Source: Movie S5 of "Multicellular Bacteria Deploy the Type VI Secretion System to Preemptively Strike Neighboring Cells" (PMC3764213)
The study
P. mirabilis cells elongate into swarmer cells (about 40 µm long) that migrate together over agar. The authors ask what happens when swarms of different strains or mutants meet, and whether the type VI secretion system (T6SS), a contractile machine that injects proteins into neighbouring cells, is involved.

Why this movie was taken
To look at the T6SS sheath in live cells of strain HI4320 located within an opposing swarm of 9C1, a transposon insertion mutant of HI4320 (gene PMI0756). HI4320 carries VipA::sfGFP, the T6SS sheath protein fused to a green fluorescent protein, induced by 10 mM L-arabinose in the swarm agar. Green reports where VipA is. Only the green (FITC) channel is shown, in a single panel. 9C1 has no green label and is not displayed; it carries dsRED in the related experiments, but this caption does not mention that label. Widefield fluorescence microscopy of live swarms. Frame interval, total duration and scale are not given.

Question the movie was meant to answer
How is the VipA::sfGFP signal distributed in HI4320 cells within the 9C1 swarm, and does it change over time?

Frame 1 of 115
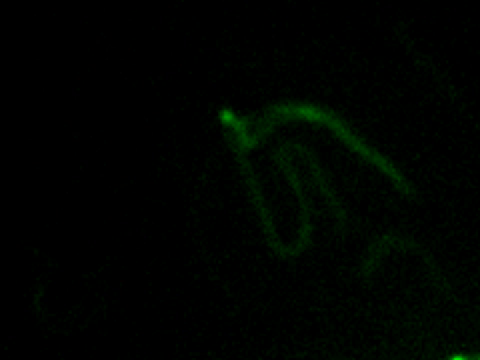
HI4320 swarmer cells here carry a labelled part of a contact-dependent weapon, the T6SS. From work in other bacteria, VipA and VipB polymerise into a long sheath around an Hcp tube anchored in the envelope. The sheath contracts within milliseconds, driving the tube and its effectors into a neighbour, and ClpV then dismantles it so the subunits can be reused. Free VipA::sfGFP should therefore fill the cytoplasm evenly, while assembled sheath should concentrate it into spots or rods that come and go. The experiment asks which state predominates when HI4320 cells lie among 9C1 cells, which probably occupy much of the dark space around them.

At this moment, most VipA looks dispersed: it fills several long, flexible swarmers along their length, including one folded into a hairpin. The cells differ in brightness, probably because arabinose induction or plane of focus varies. The brightest swarmer has a modest, broad enrichment along its arch, and a compact spot marks the tip of a short limb that meets this arch at a kink, so it is probably the same cell's pole. That spot could be assembled sheath, but overlapping cells, a tilted pole or an inert VipA aggregate would look similar. One frame cannot show whether any sheath is cycling or firing; the test is whether these concentrations move, vanish or reform.

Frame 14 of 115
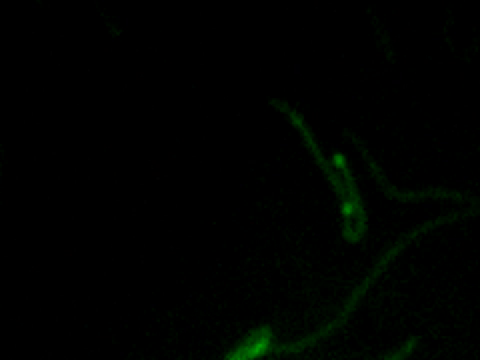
The HI4320 swarmers keep moving and flexing, and VipA in the brightest one stays concentrated at a few sites that travel with the cell. As this cell curls, loops and refolds into a tight hairpin, it keeps a focus at one tip, another partway along its body and a fainter one toward the other end. A brief intense patch came when the loop brought the tip against the interior focus; the two then separated, so it was overlap rather than new assembly.

Foci that hold their place despite such bending suggest VipA held in a stable structure, perhaps assembled sheath, though inert aggregates remain possible. No elongation, contraction or dissolution is evident, but millisecond firing could be missed. Cells differ: a swarmer passing along the edge of the field carries one much more intense focus and a smaller one, while the dimmer swarmers, including the earlier hairpin cell that has unfolded, still show mostly diffuse VipA. Flagella and pushing neighbours, including unseen 9C1 cells, probably drive the bending.

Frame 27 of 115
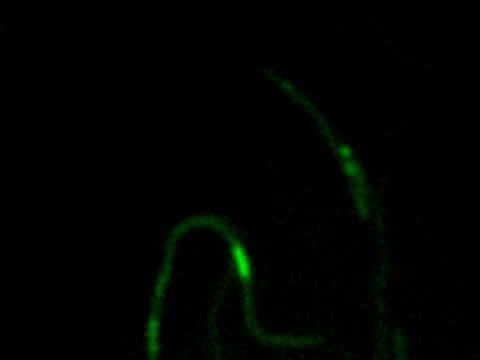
Stable VipA concentrations now look like a feature of several HI4320 cells rather than a peculiarity of one. The hairpin swarmer keeps its three foci throughout. Its tip and interior foci draw together until they sit side by side, while the bend between them persists, so the folded arms are probably sliding past or pressing against each other, not fusing or rebuilding sheath.

Fast swarmers also enter with much more intense foci, one carrying at least two. Another appears to glide around an arch like one just traced by a dimmer cell, and its concentration seems to pass from one limb to the other. That fits VipA carried along with the moving cell. Its streaked shape could be a rod-like sheath, but motion during exposure would also stretch a compact spot, so I would not call it extension.

No focus visibly dissolves or forms within a cell that can be followed. This favours long-lived assemblies, either sheath waiting to fire or inert aggregates, over frequent cycling.

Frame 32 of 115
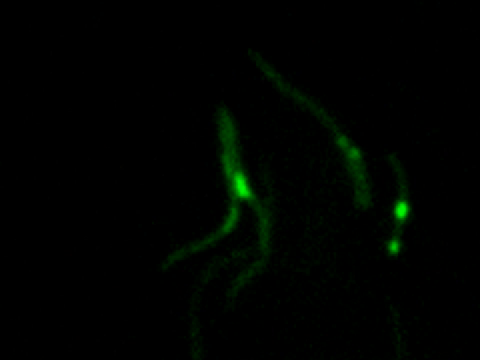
VipA remains in stable assemblies while an HI4320 swarmer changes direction. The arch cell first glides through its bend: its brightest focus descends the leading limb as two weaker ones climb the trailing limb, one crossing the apex, and a faint fourth concentration marks the trailing tip. The cell then backs up, tip first, returning that weaker focus across the bend and drawing the bright one toward it, before the limbs press together. Jammed swarmers of another species, E. coli, back out by reversing head to tail (PMC7326100); flagella or unseen 9C1 neighbours could drive the reversal here. The assemblies keep their order, and the weaker pair and the tip keep nearly constant spacing, until overlap and probable motion blur obscure the pair, so this is not clear evidence of disassembly.

The earlier streak in this cell rounds up as it slows, making motion blur likelier than a long sheath. Another entering swarmer likewise goes from a streak to two compact foci. In the hairpin cell, the paired foci merge optically, then separate, consistent with arms sliding past each other. No sheath cycling is evident; firing-ready sheath and inert aggregate remain indistinguishable.

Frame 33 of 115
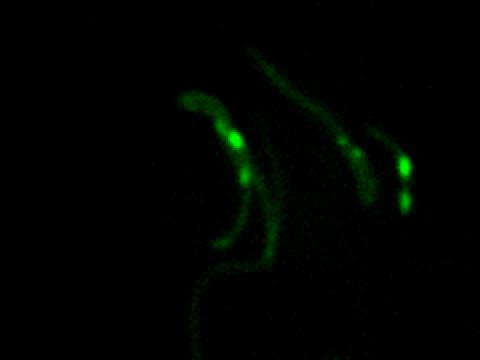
The hidden VipA assemblies reappear, so the arch cell's weaker foci were not dismantled. As the closely apposed limbs bend and slide past each other, their crowded signal separates into three concentrations: the bright one and two weaker ones, probably the pair that overlap and blur had obscured. The tip of one limb is drawn in as the folded end curls over, so motility or pushing by unseen 9C1 neighbours can account for this rearrangement without new sheath assembly.

The swarmer with two intense foci advances about one focus-to-focus spacing, and the foci travel together with their separation nearly unchanged. Both stretch along the direction of travel, as motion during exposure would produce; simultaneous sheath extension is less likely. The hairpin cell barely moves and keeps its adjacent foci.

VipA therefore stays in place within cells that are moving and bending. This strengthens the case for long-lived structures, but still cannot separate loaded sheath from inert aggregate.

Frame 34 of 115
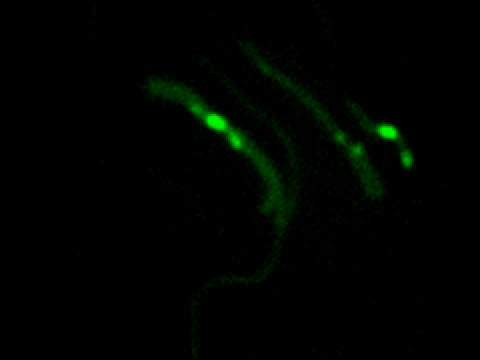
The arch swarmer glides forward with its folded end leading, carrying its VipA assemblies with it. The folded end and all three foci advance together, while the free tip of the trailing limb swings in and comes to lie against the rest of the cell. The bright focus and the weaker one behind it end up closer together, whereas its spacing from the one ahead barely changes. Limbs sliding or straightening against each other could do this without any sheath being rebuilt.

The swarmer with two intense foci rounds a bend, its dimmer end leading. Its rear focus now sits almost where the front one was, with their separation nearly unchanged, so VipA is carried along the path the cell follows. The front focus has turned to align with the new heading, as either motion blur or a rod lying along the cell axis would.

The hairpin cell keeps its adjacent foci, and the fainter, long swarmers remain diffuse. No assembly, contraction or loss of sheath is evident.

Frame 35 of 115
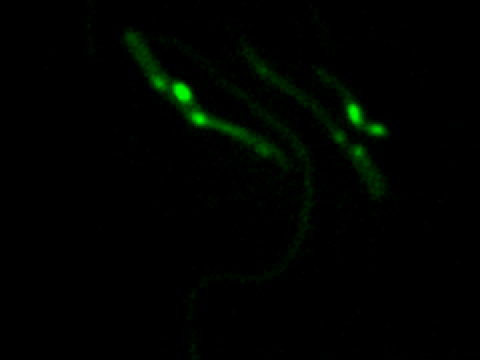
The arch swarmer keeps gliding forward and its VipA assemblies ride with it: the folded end and all three foci advance by a similar distance. The bright focus now lies to one side of the weaker pair, whose spacing is nearly unchanged, as expected if it sits in one limb and they sit in the other. The rear focus looks somewhat brighter, but overlap or focal plane could explain that without added sheath.

The two-focus swarmer follows its curved path, its rear focus nearly taking the front one's former place and orientation. Their slightly shorter separation fits bending. Foci turning with the local path fits either motion blur or rods along the cell axis.

The faint swarmer slides in the same direction, probably as part of a loosely moving group, and its VipA stays diffuse. The hairpin cell's foci hold still. Neither moving nor stationary cells visibly assemble or lose sheath.

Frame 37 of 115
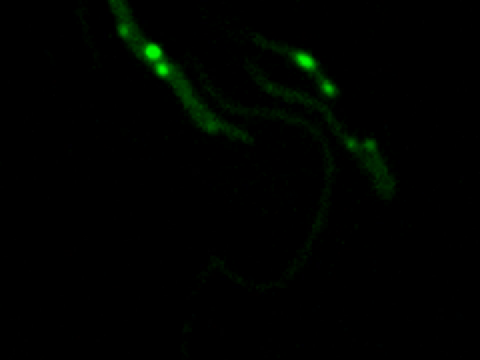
The arch swarmer is still travelling folded, and its limbs slide past each other without disturbing the VipA assemblies. As the folded end glides on, the bright focus first edges toward the leading focus of the weaker pair, then shifts back beside the trailing one, while that pair's spacing stays essentially constant. A single sheath growing or shrinking would not explain this; two limbs with independently anchored assemblies would.

The two-focus swarmer straightens as it leaves its bend, and its foci regain their earlier separation. That supports bending, rather than a change in VipA, as the cause of their brief approach.

The hairpin cell's long arm now bows and its tip swings slightly beside the interior focus, yet both foci persist. The faintest long swarmer bulges outward and develops a sharp kink, probably from compression by motility or unseen 9C1 neighbours, without visible VipA concentrating at the kink. Mechanical strain therefore does not visibly trigger sheath assembly or loss here.

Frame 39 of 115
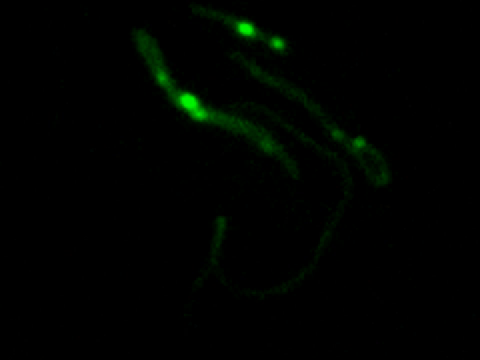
The faint swarmer now shows how folded cells can arise: its kink lengthens into a tight hairpin as the two flanking limbs come together and its far end is drawn in. The apposed stretch brightens, as two overlapping widths of dispersed VipA would, so this is probably not sheath forming. Opposed flagellar thrust or unseen 9C1 neighbours could buckle it.

The arch swarmer has backed up: its free ends now lead and the opposite, apparently folded end trails, with the shift growing larger in the latest step. All three foci travel with it at nearly unchanged spacing, so reversal does not visibly disturb its VipA assemblies.

The two-focus swarmer slows while keeping its foci equally far apart. Both become rounder, which supports motion blur over extended sheath. The hairpin cell's fold opens into a loop and its paired foci separate modestly, each intact. Again, VipA follows cell mechanics, with no visible sheath turnover.

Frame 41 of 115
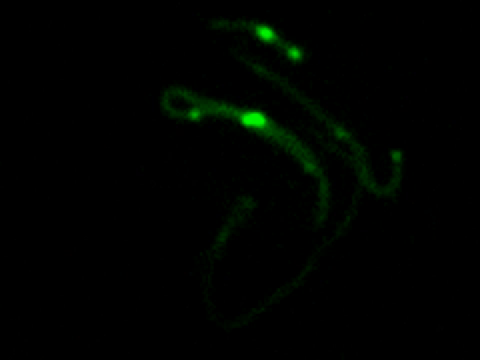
The arch swarmer keeps backing up, and its rear end opens into a loop, confirming that this end is the fold. One weak focus now sits in a single limb at the loop's neck. The bright focus draws away from it and overlaps the other weak one, while the weak pair stays roughly as far apart, again what sliding limbs with independently held VipA would give. The larger, elongated bright patch is therefore probably overlap, not sheath growth.

The hairpin cell partly unfolds, and its tip focus swings out on the free end, well away from the interior focus; both persist. VipA there is thus held at or near the pole rather than gathered by the fold.

The two-focus swarmer now moves with its focus-bearing end leading, apparently a reversal, at unchanged spacing. The faint cell's short arm is drawn in beside its other limb while that limb bows, without forming a clear focus. No sheath turnover is visible despite this remodelling.

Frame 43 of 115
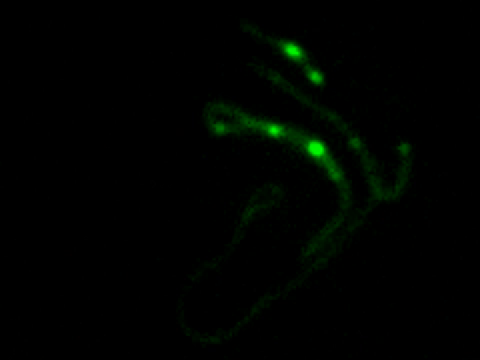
The arch swarmer's limbs keep sliding past each other, and its large VipA patch resolves into two foci that draw steadily apart. That confirms overlap rather than sheath growth, and its shrinkage is not contraction. The weak pair keeps its spacing, but its trailing member comes nearer the fold as the bright focus and its limb's free tip pull ahead. This limb is probably drawing the cell body around the bend, beginning to unfold it. A faint concentration in the other limb keeps roughly its distance from the weak pair, as expected of the tip assembly seen when this cell first reversed, so it is probably polar.

The hairpin cell likewise slides through its bend: its short arm lengthens as its interior focus approaches the turn. The two-focus swarmer advances with its spacing unchanged. The faint cell's apposed stretch opens into a small loop while its long limb bows farther, still without a clear focus. Motility and bending reposition VipA; no sheath turnover is visible.

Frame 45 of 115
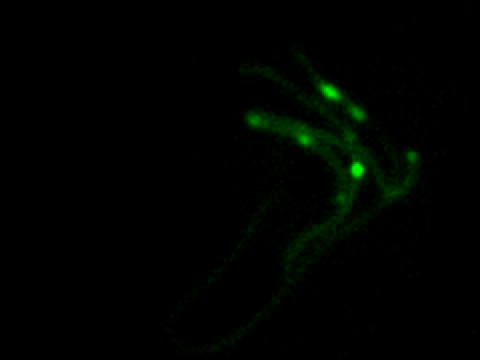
The arch swarmer keeps drawing its body around the fold, and its limbs now part enough to show which holds which VipA assembly. The bright focus lies in the outer limb and pulls farther ahead of the weak pair, which keeps its spacing in step with the faint, probably polar focus of the inner limb. The trailing weak focus now occupies the tightened fold, so sharp curvature does not visibly dislodge it.

The two-focus swarmer speeds up, its foci lengthening along its path at unchanged separation, consistent with motion blur rather than sheath extension. The hairpin cell keeps its polar focus; its interior one becomes less distinct as the arch cell's limb closes in, possibly a focus or overlap effect rather than disassembly.

The faint cell's loop narrows and vanishes, and its end looks single and dim. It probably unfolded, though leaving focus could contribute; losing the doubled signal fits overlap. No sheath turnover is evident.

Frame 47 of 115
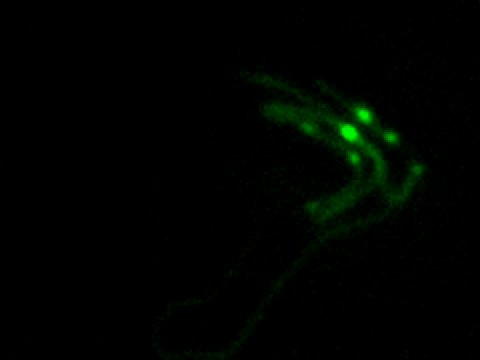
The arch swarmer reverses its travel around its own bend: the inner limb, which had been drawn toward the fold, now advances tip-first while the outer limb pulls back. The weak VipA pair and the faint polar focus move away from the fold with little change in spacing. The bright focus slips modestly in the first step, then shifts clearly back toward the fold as its limb's tip recedes. The weak focus that occupied the fold has passed through into the inner limb, leaving diffuse VipA at the turn, so the fold is a mechanical bend rather than an anchoring site. Reversed flagellar thrust is the likely cause, although unseen 9C1 neighbours could push too.

The two-focus swarmer slows, and its foci become more compact without moving apart, again favouring motion blur. The hairpin cell keeps its polar focus; its interior one may be hidden where the bright focus now lies. The faint cell's bow sharpens into corners without a focus. No sheath cycling is evident.

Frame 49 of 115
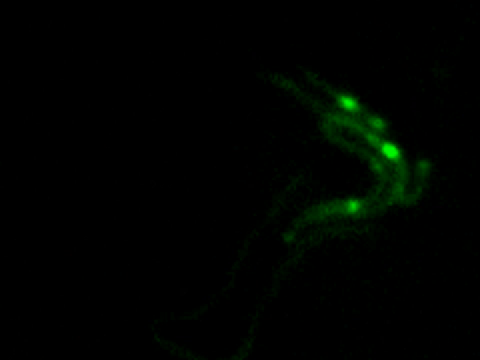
The arch swarmer shifts from sliding around its fold to gliding as a unit, free ends leading. At first its inner limb does most of the moving, carrying its weak VipA pair away from the fold while the bright focus in the outer limb advances little. Then both limbs advance and draw the fold along behind them as it opens into a narrow loop. The weak pair rounds the bend in order, with the faint polar focus still ahead, so its VipA assemblies survive another passage through curvature. Better-aligned flagellar thrust could produce this, as could pushing by unseen 9C1 cells.

A small concentration emerges just behind the departing bright focus. It is probably the hairpin cell's interior focus uncovered, as suspected, though new assembly cannot be excluded. That cell keeps its polar focus as its tip bends upright.

The two-focus swarmer pauses, then moves opposite to the arch cell at unchanged spacing. The faint cell's bow sharpens with VipA still diffuse. No sheath contraction or loss is evident.

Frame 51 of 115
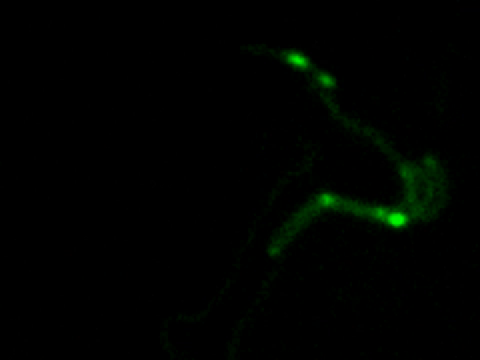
The arch swarmer now moves as a coordinated folded unit, free ends leading and fold trailing. Both limbs pass together around a bend and close up side by side, the bright VipA focus keeping pace with the trailing weak one. The weak pair keeps its order. Its slightly wider straight-line separation fits the cell straightening, and the distance from its leading member to the faint polar focus hardly changes. That leading focus now sits at a new corner, but it arrived already assembled, so bending did not create it.

The two-focus swarmer glides away at unchanged focus spacing, dim end leading, and uncovers a long, thin limb with only dim, dispersed VipA. This limb reaches from near its rear focus to the hairpin cell, so it is probably that cell's long arm, over which the swarmer had been lying, rather than a trailing body.

The hairpin cell's polar focus stays nearly put. A faint spot, probably its interior focus, comes nearer, suggesting renewed folding, although the arch cell's trailing fold overlaps there. The faint cell's bow narrows and one limb withdraws, without foci. No sheath turnover is evident.

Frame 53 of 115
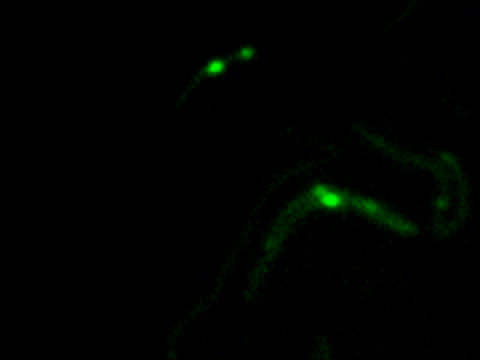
The arch swarmer switches back to sliding its limbs past each other, probably by unequal flagellar thrust or pushing from unseen 9C1 cells. The outer limb carries the bright VipA focus from behind the trailing weak focus to beside the leading one, and its free tip passes the other limb's polar focus. That polar focus and the weak pair move much less. The mid-passage elongated patch is therefore overlap: it resolves into unchanged assemblies. The fold follows the advancing limb and clears the hairpin cell.

There, a discrete interior focus reappears with the polar one, strengthening the view that it was hidden rather than dismantled.

The two-focus swarmer runs fast, then slows, its foci rounding at unchanged separation. The thin limb stays behind, joined to the hairpin cell, which confirms whose arm it is and puts the swarmer's rear focus near its trailing end. The faint cell's bow straightens, VipA still diffuse. No sheath turnover is evident.

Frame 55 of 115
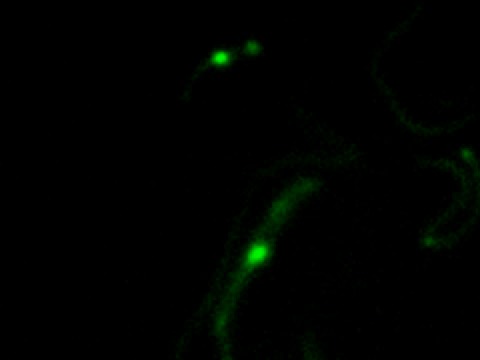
The arch swarmer returns to gliding as a folded unit, free ends leading, and accelerates as both limbs and the fold follow its bend together. Its bright VipA focus and the leading weak focus merge as the limbs press together. The enlarged patch is therefore probably overlap again: the spacing to the other weak focus barely changes, and the faint focus ahead keeps pace.

The hairpin cell slides its body around its own turn. Its long arm shortens as the free tip is drawn in, carrying the interior focus into the tightened fold. That focus doubles its direct distance from the polar one, yet their separation along the body changes little, so VipA seems fixed to a place in the cell rather than to the bend.

The two-focus swarmer drifts slowly at unchanged spacing. A new faint swarmer sweeps in along a curve, and the older faint cell bends sharply again; both show only dispersed VipA. Transport and folding explain these rearrangements without visible sheath turnover.

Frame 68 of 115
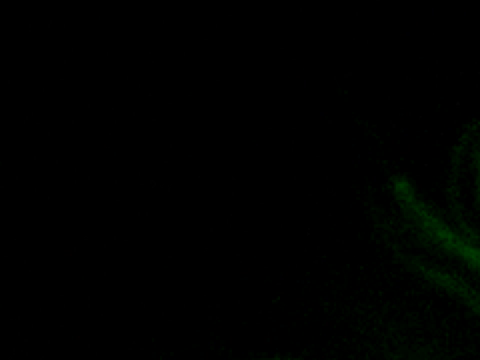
The labelled HI4320 swarmers largely migrate out of view, taking their VipA assemblies with them, so the loss of signal reflects cell movement more than sheath disassembly. The arch cell speeds away with its free ends leading and its fold trailing. Before it leaves, its enlarged patch separates into distinct foci, which confirms the overlap I inferred earlier.

The two-focus swarmer accelerates around a curve toward the hairpin cell, its dimmer focus leading. The foci close up slightly and stretch along its path, as bending and motion blur would produce. The faint swarmers shift the same way, probably carried in a common stream, their VipA still diffuse.

The hairpin cell's interior focus slides out of the fold, leaving diffuse VipA there, so again curvature does not hold it. A focus that is probably its polar one persists as the cells crowd together, then becomes a weak, broad patch. The cell outlines broaden too, so defocus is likelier than disassembly, though sheath loss cannot be excluded.

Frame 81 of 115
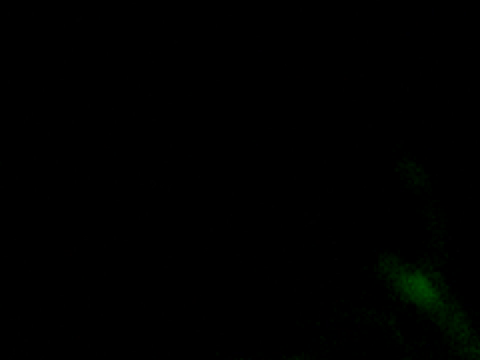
HI4320 cells keep streaming through this spot, and VipA again moves with them. A faint swarmer slides out along the remaining limb, extends past its tip as a long arc and then almost vanishes, its VipA dispersed throughout. It probably follows a track between unseen 9C1 cells.

The limb left behind keeps a modest enrichment near its tip at first, probably the hairpin cell's polar focus, although overlap with the passing swarmer may add to it. The limb then bends sharply, broadens and fades. Dispersed VipA and the enrichment dim together, which fits a cell sinking or lifting out of focus better than sheath disassembly, which should return subunits to the cytoplasm.

Meanwhile, a stronger concentration enters from outside the field and advances beside the fading limb. It arrived already formed, so it was not assembled here. It may be a focus returning in a reversing swarmer, but defocus blurs its shape and I cannot identify the cell. No sheath cycling is evident.

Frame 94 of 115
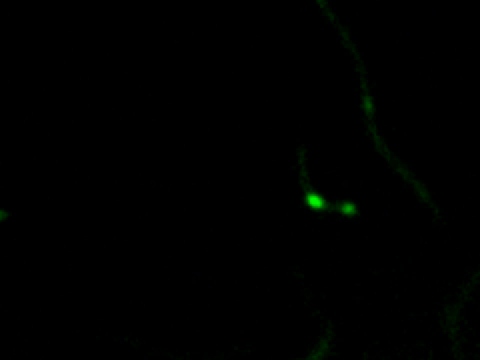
VipA in these HI4320 swarmers is still held in stable assemblies, which become clear again once the cells return to sharp focus. This supports defocus over disassembly for the earlier fading, although an abrupt focus jump, perhaps with a pause in recording, prevents following any cell across it.

A two-focus swarmer carries a bright interior focus and a weaker one at or near one end. It is probably the earlier one, because its foci have nearly the same spacing, within about 3%, and a similar brightness ratio, roughly two to one. It first barely moves, then glides away from its focus-bearing end, turns and backs up slightly. The foci stretch during the fast step and become more compact afterward at almost unchanged separation, so motion blur is likelier than sheath extension. The bright focus stays slightly elongated even when nearly still, as a short rod or an aggregate could.

A long swarmer glides past tip-first, carrying a leading polar focus, an interior one and a weaker one toward its rear, against dispersed VipA. Their order and spacing persist until the tip leaves view. Polar and interior assemblies therefore recur across cells, without visible sheath cycling.

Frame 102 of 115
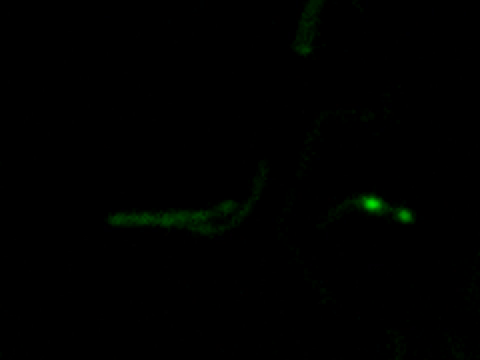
HI4320 swarmers here turn back by two routes, and both carry VipA along without visible turnover. A folded cell enters with its fold leading, swings around a tight arc and heads back, its limbs trailing. Its broad, brighter body splits into two limbs, so the extra signal is probably doubled dispersed VipA. A modest enrichment at the shorter limb's tip, seen on entry, appears there again afterward.

The long swarmer instead appears to slide its body through a hairpin. Its interior focus travels around a bend toward the doubled end, where the spot now seen is probably that focus reaching the fold.

The two-focus swarmer hooks its dim limb around, then moves with its focus-bearing end leading, opposite to its earlier glide. Focus spacing stays nearly constant. While this cell moves little, its bright focus remains elongated and turns with the local cell axis, which favours a short rod or elongated aggregate over blur alone. No contraction or disassembly is evident.

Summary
HI4320 swarmers can keep VipA as dispersed subunits or concentrate it in assemblies. From work in other bacteria, T6SS sheath assembles, contracts to drive effectors into a neighbour, and is recycled by ClpV. Here, most early cells held dispersed VipA, one swarmer carried a polar focus and interior foci, and others at the edge of the field already had much brighter foci (frames 1–16). More such cells then entered (frames 22–27). From frames 29 to 55, swarmers glided, reversed, folded and slid their limbs past each other, while their foci kept their order and nearly constant spacing along the body. Apparent merging and growth of foci resolved as overlap when limbs slid apart (frames 7–8, 41–43, 53 and 55–56). Most labelled cells then left view or lost focus (frames 56–84). After a refocus, a two-focus swarmer, probably the earlier one by its focus spacing, and a long cell with polar and interior foci were seen (frames 85–102). The long cell's interior focus passed round its fold into the other limb, and by frame 107 nearly all labelled cells had gone, leaving one dim fold at the edge. Flagella, and probably pushing by unseen 9C1 cells, moved and bent the swarmers; VipA assemblies rode along.

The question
Partly answered. VipA is dispersed along many HI4320 cells, sometimes without a clear focus, while other cells add one to a few compact polar or interior foci (frames 1, 34, 43, 53, 94 and 102). The pattern changes mainly because cells move, fold and overlap. In cells I could follow, foci persisted, and I saw no clear assembly, contraction or disassembly (frames 29–55 and 85–102). In another P. mirabilis strain, discrete TssB-sfGFP (VipA homolog) structures depended on a working T6SS membrane component and an assembly-competent TssB, and elongated ones stayed stable during imaging, unlike in V. cholerae (PMC5614524). That favours sheath here, but loaded sheath, contracted sheath not yet recycled, and inert aggregates from induced expression remain possible. Millisecond firing could be missed, the brightest foci reach the display ceiling, and frame timing is unknown: in V. cholerae about half of sheaths contracted within 5 min (PMC5797969), so a short movie might catch few. 9C1 contacts are invisible. In Movie S3 of the same study, bright spots also appear in labelled HI4320 cells meeting an identical swarm, so 9C1 does not seem necessary for foci; whether it changes their number or stability is not shown.

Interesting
1. The two-focus swarmer combines very bright foci with a dim body, whereas some cells show only dispersed VipA (frames 43, 53 and 102). Foci may draw down the free pool. Confidence is moderate for the contrast, low for the cause. Photobleaching recovery, calibrated intensities, native-level VipA expression and a VipB mutant could test exchange and separate sheath from aggregate.

2. Polar and interior foci hold their places through bends and reversals; the arch cell's weak pair kept its spacing from frames 30 to 51. This suggests envelope anchoring or aggregates too large to diffuse. Confidence is high for persistence, low for anchoring. Co-labelling a baseplate protein and ClpV, with fast imaging, could distinguish these.

3. Swarmers fold into hairpins, slide their limbs independently and sometimes travel folded (frames 39–55 and 96–106). P. mirabilis swarmers are about 26-fold less rigid in bending than vegetative cells, and neighbours' motion and collisions reshape them (PMC6786863). Folding may let long cells turn in crowds and change which surfaces touch neighbours. Confidence is high for folding, low for its function. Labelling flagella and both strains, and comparing non-flagellated cells in the same swarm, could test whether the cell's own thrust or its neighbours bend it.

